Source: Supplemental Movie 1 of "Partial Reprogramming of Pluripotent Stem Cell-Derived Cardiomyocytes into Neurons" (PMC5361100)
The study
The authors put neurogenic transcription factors, earlier used on fibroblasts, into mouse and human pluripotent stem cell-derived cardiomyocytes, and test how the cells respond using staining, gene expression and patch-clamp recording.

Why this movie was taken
It follows individual living mouse cells over time. Cardiomyocytes were differentiated from mouse embryonic stem cells carrying eGFP under the Nkx2-5 cardiac enhancer and base promoter, sorted for eGFP, and transduced with doxycycline-inducible lentiviruses for Brn2, Ascl1 and Myt1l (BAM). Doxycycline, added about 24 h after transduction, switches the factors on. Filming is described as lasting three days following doxycycline. Images are greyscale; bright signal is presumably eGFP, which marks cells of cardiac origin, but the channel is not stated. No neuronal marker is imaged. Straight seams cross the picture, probably where neighbouring fields were stitched together; no separate conditions are labelled and no untreated control is indicated. The black side bars are padding. There is no printed clock or scale bar; the frame interval is not given.

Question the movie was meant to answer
Does the appearance of individual eGFP+ cells change while the factors are expressed, and if so, how and when?

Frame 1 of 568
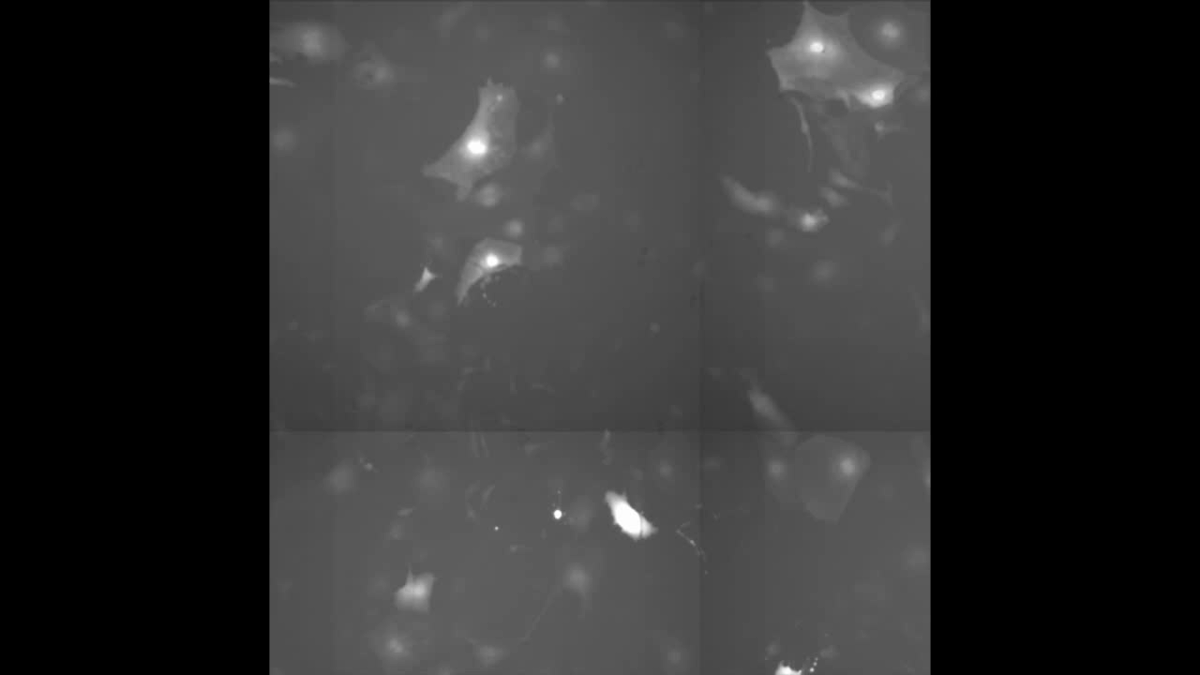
These are cardiomyocytes derived from mouse embryonic stem cells. The Nkx2-5 cardiac enhancer drives their eGFP, so the presumed eGFP signal records cardiac origin; because the protein is long-lived, it could persist even after the enhancer shuts down. Normally such cells spread on the substrate, anchored at focal adhesions and filled with contractile myofibrils, while cardiac transcription factors sustain their identity. Doxycycline now challenges that state: Ascl1 can open neuronal genes in closed chromatin in fibroblasts, Brn2 works alongside it, and Myt1l represses non-neuronal programs. The question is whether a cardiac cell will give up its flat architecture for a compact body with thin processes.

At the start, the clearest cells are still broad, thin and polygonal, with concave edges pulled taut between anchored corners, as expected of adherent, tension-bearing cells. Their signal peaks over the nucleus, where free eGFP tends to accumulate and the cell is thickest. The population is already mixed: some cells are small, compact and very bright, others dim or out of focus. A slender strand runs below the large paired cells, and beaded threads lie elsewhere, perhaps retraction fibres or cell remnants. Thin extensions alone therefore cannot be taken as neuronal conversion; change must be followed cell by cell.

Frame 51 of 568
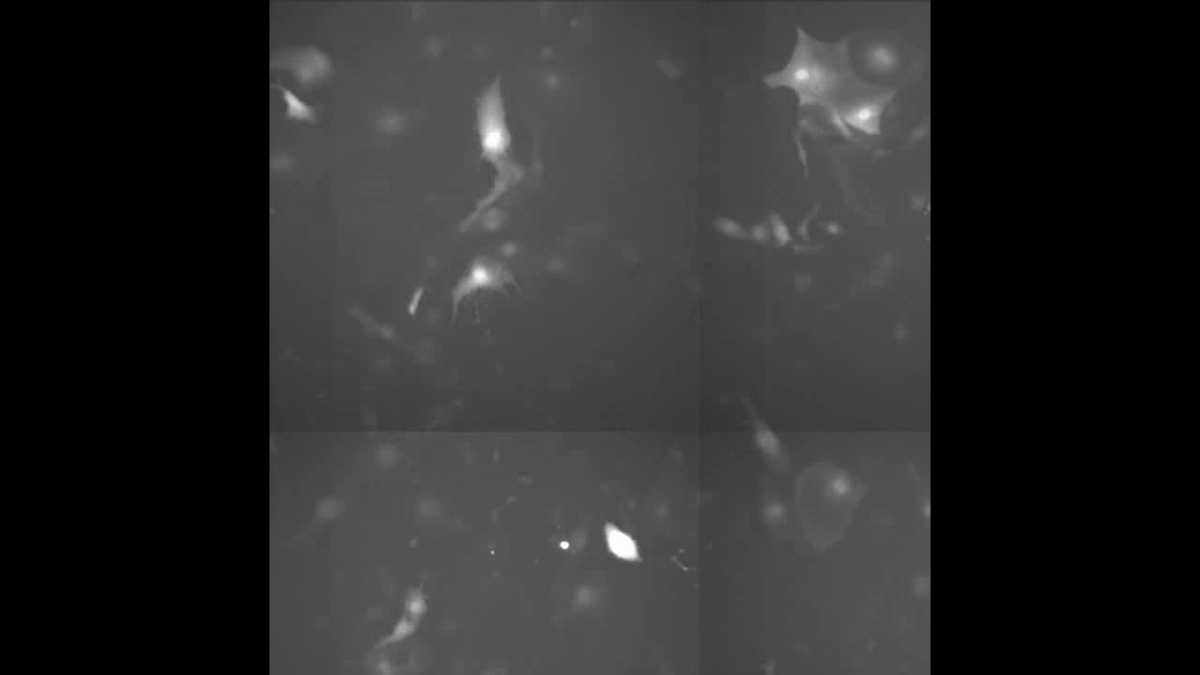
Several cardiomyocytes are giving up spread area, but unevenly, which suggests that each cell's adhesion and contractility is shifting on its own schedule. The broad cell beside the cluster first draws its upper part into a spindle, while its lower sheet stays spread; that sheet then collapses late in the interval into a narrow, bent tail. Probably some focal adhesions release and actomyosin tension pulls the membrane in, while surviving adhesions hold the tail. The cell below it loses its clean edge and ends ragged, with fine strands along the line of earlier beads, more like retraction fibres than growing neurites.

The brightest cell shortens modestly, from about 2.2 to 1.8 times as long as wide. A compact bright unit elsewhere resolves into two bodies side by side, then staggers into a tailed shape: a division or two touching cells parting. The paired cells and the dim polygonal cell stay largely flat. If frames are evenly spaced over three days, this is roughly six hours, enough for factor protein to begin accumulating but early for a rebuilt neuronal cytoskeleton. Ordinary migration or stress from transduction or light could also produce it. Presumed eGFP remains clear in the reshaping cells, so their origin is still traceable.

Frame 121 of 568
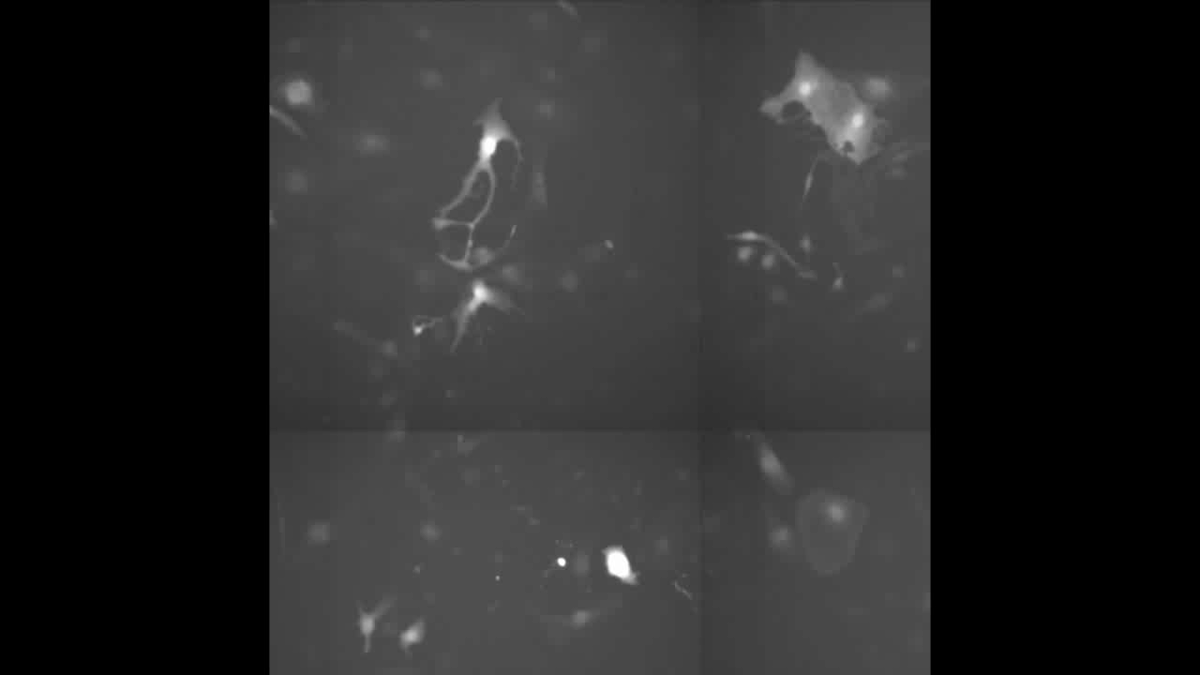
The cardiomyocyte with the bent tail now has an arborised shape, and simple retraction no longer explains it. Its tail first puts out side arms and thins to a stalk ending in a flattened patch; a second strand then appears, and by the end looped, branched processes join small spread tips to a compact body. Tip spreading suggests local actin protrusion, while thinning between anchored tips and a body moving away suggests tension. The loops could be sheet remnants or branches that met. Microtubule bundling, as in neurites, is possible but unseen.

The compact two-body unit also separates: its bodies draw apart, stay joined by a thin bridge, then part as two small cells with short processes. This could be late abscission or a contact being pulled out.

The paired cells respond later: they hold their flat sheet, then late in the interval lose corners and open gaps at a frayed margin, probably as adhesions fail. The cell below the branched one narrows from a fan into arms, while the dim polygonal cell stays flat. With even spacing this is about 15 hours, so shape is changing cell by cell, but neuronal identity remains untested.

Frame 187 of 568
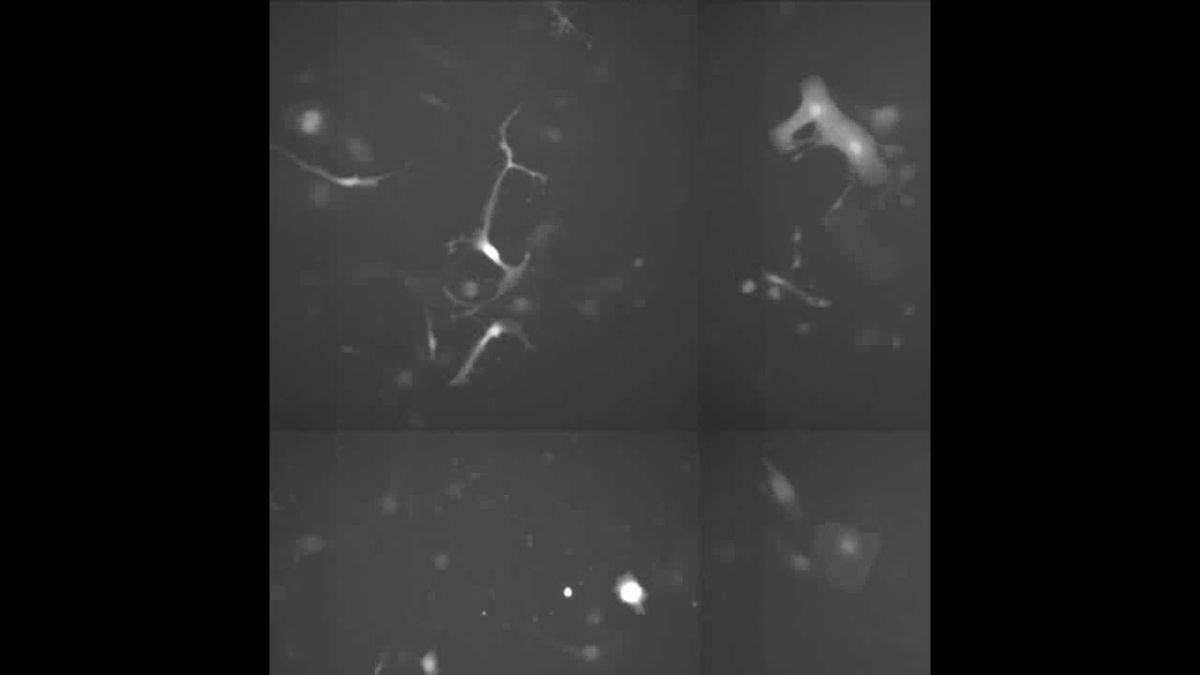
The branched cardiomyocyte now moves its cell body through processes it had already built. The body, probably with the nucleus, leaves the upper patch, slides down the stalk and reaches the lower fork about midway, then stops beside the far arms. This outpaces the field's shared drift. The vacated patch thins into a branched trailing process, and the loop opens into side arms as the body passes. Where the body earlier drew away from its anchored tips, it now travels toward them. Migrating neurons move this way, with actomyosin and microtubule motors shifting the nucleus, but other motile cells can too.

A second cell migrates in with a compact body and long trailing process, while one of the two recently separated small cells stretches into thin arms. The cell below the branched one narrows into two arms. The pair thickens into a smooth-edged Y around an enlarged gap. The brightest cell goes the other way, shortening to nearly round with small spikes, so losing a spread shape does not always yield thin processes. The dim polygonal cell stays flat. With even spacing this is about 24 hours; identity remains untested.

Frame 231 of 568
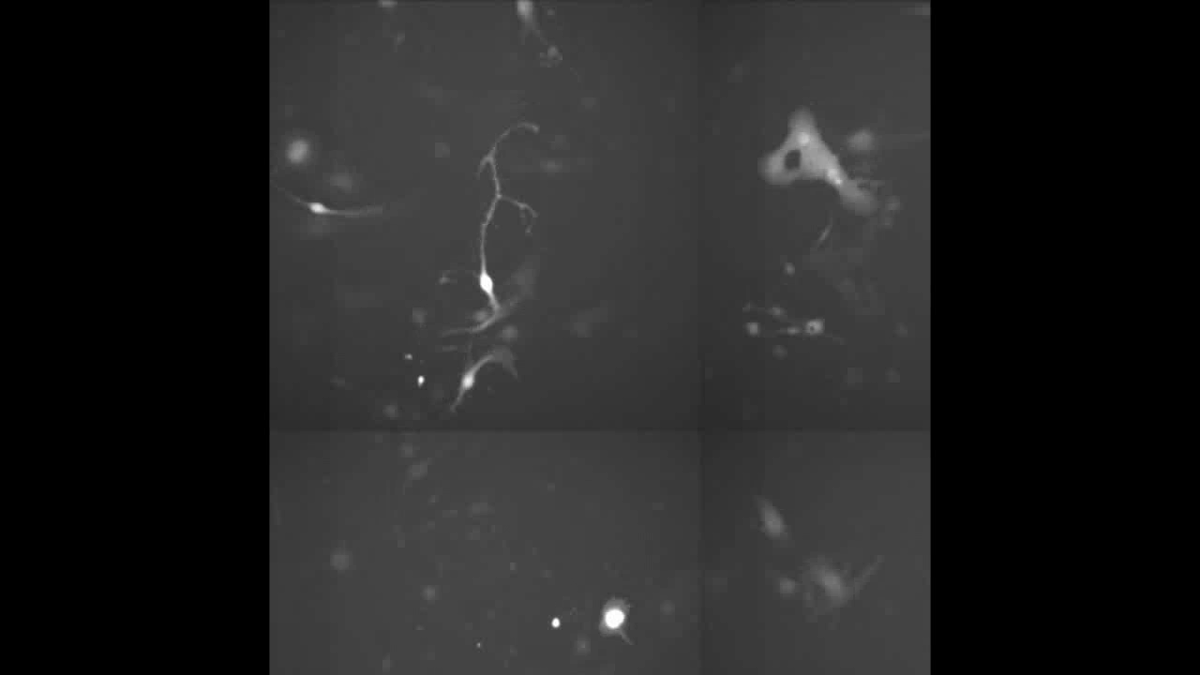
The branched cardiomyocyte is now extending its far process while its cell body shuttles along the shaft. Relative to the branch points, the body first backs away from the lower fork, drawing out a thin stalk, then returns. The upper process lengthens by about half, curves and gains a side branch. The shaft is wide above the body while the body sits high, yet the body then moves down, and the shaft ends narrow and beaded. Because this growth occurs far from the body, it favours local actin protrusion, perhaps with microtubule extension, over retraction alone.

The cell that migrated in reverses along its own process, and the cell below the branched one shifts its body from its bend into one arm. New images arrive only about every two hours on this time scale, so these jumps may really be gradual.

The dim polygonal cell finally contracts, loses its flat outline and puts out a spike from one corner. The pair stays broad around a rounded hole. Two small elongated cells break into round bodies, probably dying, so some changes reflect stress. Even spacing puts this near 29 hours; neuronal identity remains untested.

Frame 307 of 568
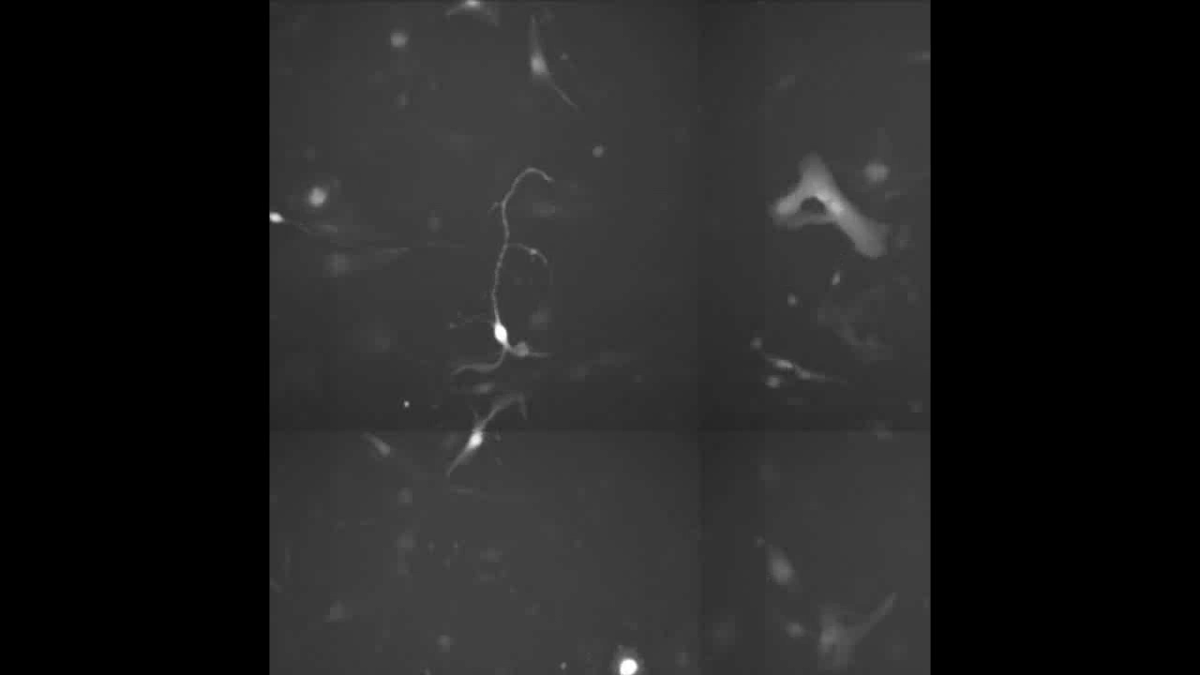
The branched cardiomyocyte now treats its arbor as a stable track, and its cell body makes a round trip along the shaft without net migration. The body runs up to just below the upper branch point, pauses, then returns to the lower fork. The shaft widens above the body before the climb, but the stalk below is still thin when the descent begins and thickens only before the last step, so swelling does not reliably announce direction. In migrating granule neurons the base of the leading process widens before the cell body follows [PMC4289176]; the climb resembles this, but it is not proof of identity. The upper process persists, while its side branch simplifies.

The dim, once-flat cell gathers into a small ragged body, and its corner spike lengthens into one straight arm, a second change from flat sheet to process-bearing shape.

The neighbour below the branched cell also moves its body into its bend and back. The migratory cell advances behind a small fan, then reverses and nearly leaves view, trailing a long, thin process. The pair widens its gap but stays broad-armed, while its two bright, probably nuclear peaks draw closer.

One small cell I called probably dying is again spindle-shaped, or was replaced by a migrant, so that reading is weakened. Even spacing puts this near 39 hours.

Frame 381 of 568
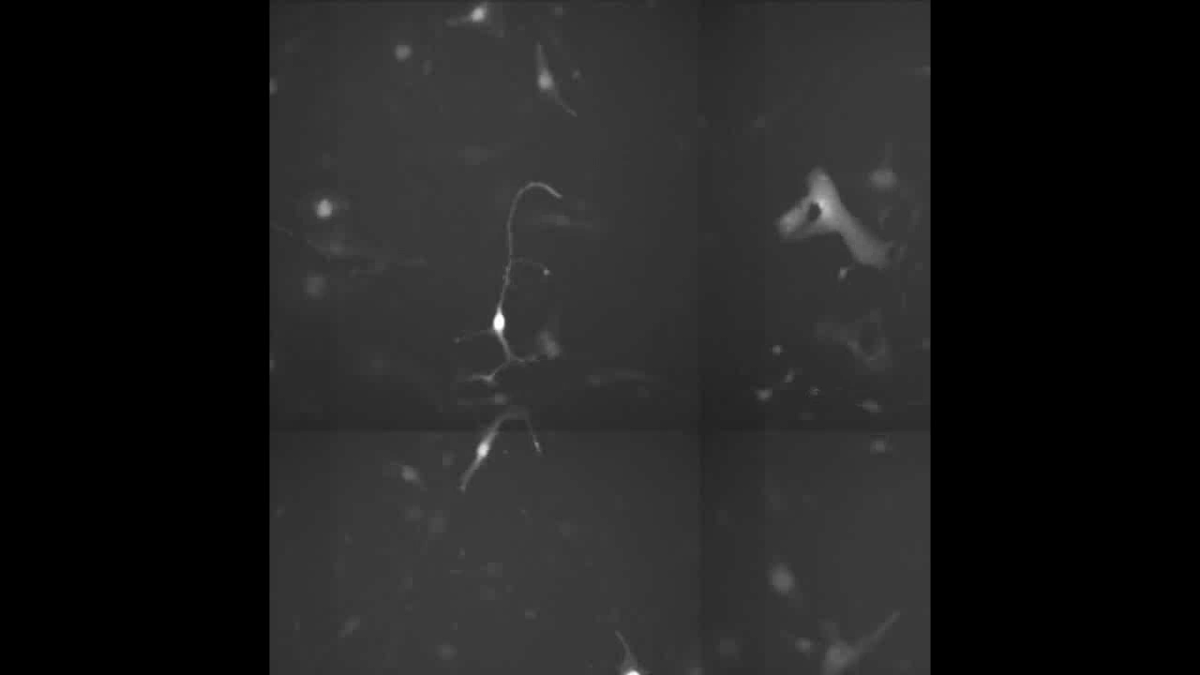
The branched cardiomyocyte repeats its round trip, so body shuttling along a persistent process is now a recurrent behaviour. Its body leaves the lower fork, climbs to the upper branch point, pauses, then drops back to stop at the side arm above the fork. The upper process keeps its length, while the flat lower arms narrow into thin branches. Stable microtubules probably hold the shaft while traction shifts between its ends; nothing here shows which motors move the nucleus.

The neighbour below keeps its body in one arm while the other grows past the bend into a thin process with a small swollen tip, favouring local protrusion there. The very bright cell at the field edge, rounded earlier, also extends a tapered process. The pair partly closes its gap and stays broad, and its two bright peaks merge into one at the junction, probably two nuclei coming together in one sheet or overlapping. The response remains uneven.

Among the small spindle cells, one rounds into an intensely bright sphere that then collapses to a faint speckled remnant, so death is likely there; others simply move apart as separate compact cells. Even spacing puts this near 48 hours; neuronal identity remains untested.

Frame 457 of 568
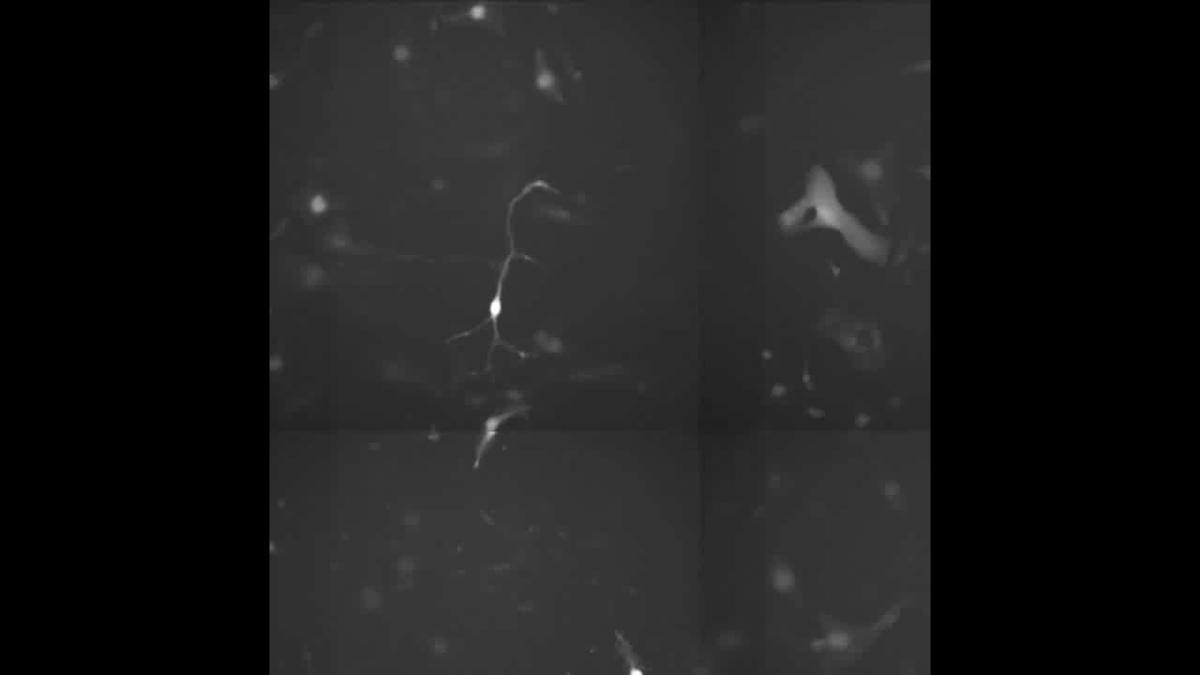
The branched cardiomyocyte now remodels the lower end of its arbor as its cell body passes, so the "stable track" I described holds only for the upper shaft. The body drops to the lower fork, tilts into the left side arm, which thickens and shortens beside it, then leaves up the shaft and stops partway. Behind it the side arm draws out thin again, the lower arms become fine branches, and the fork ends closer to the side arm. The shaft above the body has widened, as it did before the earlier climbs. Competing traction among the arms probably decides which one the body enters, with cytoplasm shared between them. The upper process persists but becomes kinked and thicker near its tip.

The neighbour below moves its body into the bend, and the thin arm with the swollen tip fades from view as the body approaches; it either retracted or emptied to a strand too faint to see. This cell ends shorter. The pair stays broad around a narrower gap, while the dim, once-flat cell keeps its compact body and single straight arm. With even spacing this is about 58 hours: process-bearing shapes are maintained in some cells, not across the population, and identity remains untested.

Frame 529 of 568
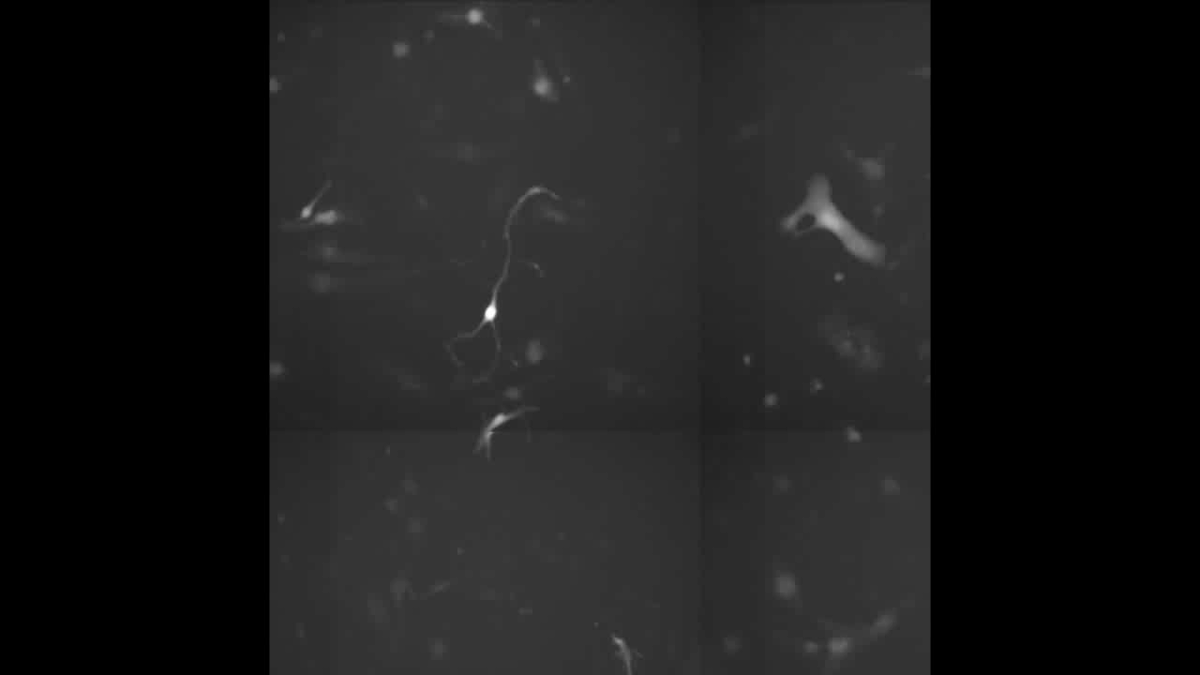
The branched cardiomyocyte now parks its cell body and remodels the arms instead. The body dips briefly toward the lower fork, although the shaft was wider on its other side, then backs off and stays where the side arm and lower stalk diverge, with no long run up the shaft. Below it, the side arm grows longer and bends, while the right-hand twig fades toward a detached-looking remnant and the remaining lower arm curves inward, nearly closing a ring. The upper process persists, but its side twig thins to a barely visible link. Probably microtubule-supported arms survive while weakly attached twigs lose cytoplasm and retract.

The neighbour below moves its body off the bend into its upper arm, and its lower arm frays into fine strands. A faint strand also reappears close to where its thin arm faded, so that arm may not have fully retracted. The very bright edge cell's body leaves view while a branched process stays behind. Near the opposite edge a second compact cell appears beside a round one, preceded by a process from outside, so arrival is likelier than division. The pair stays broad.

With even spacing this is about 67 hours: the branched cell keeps a neuron-like shape, but identity remains untested.

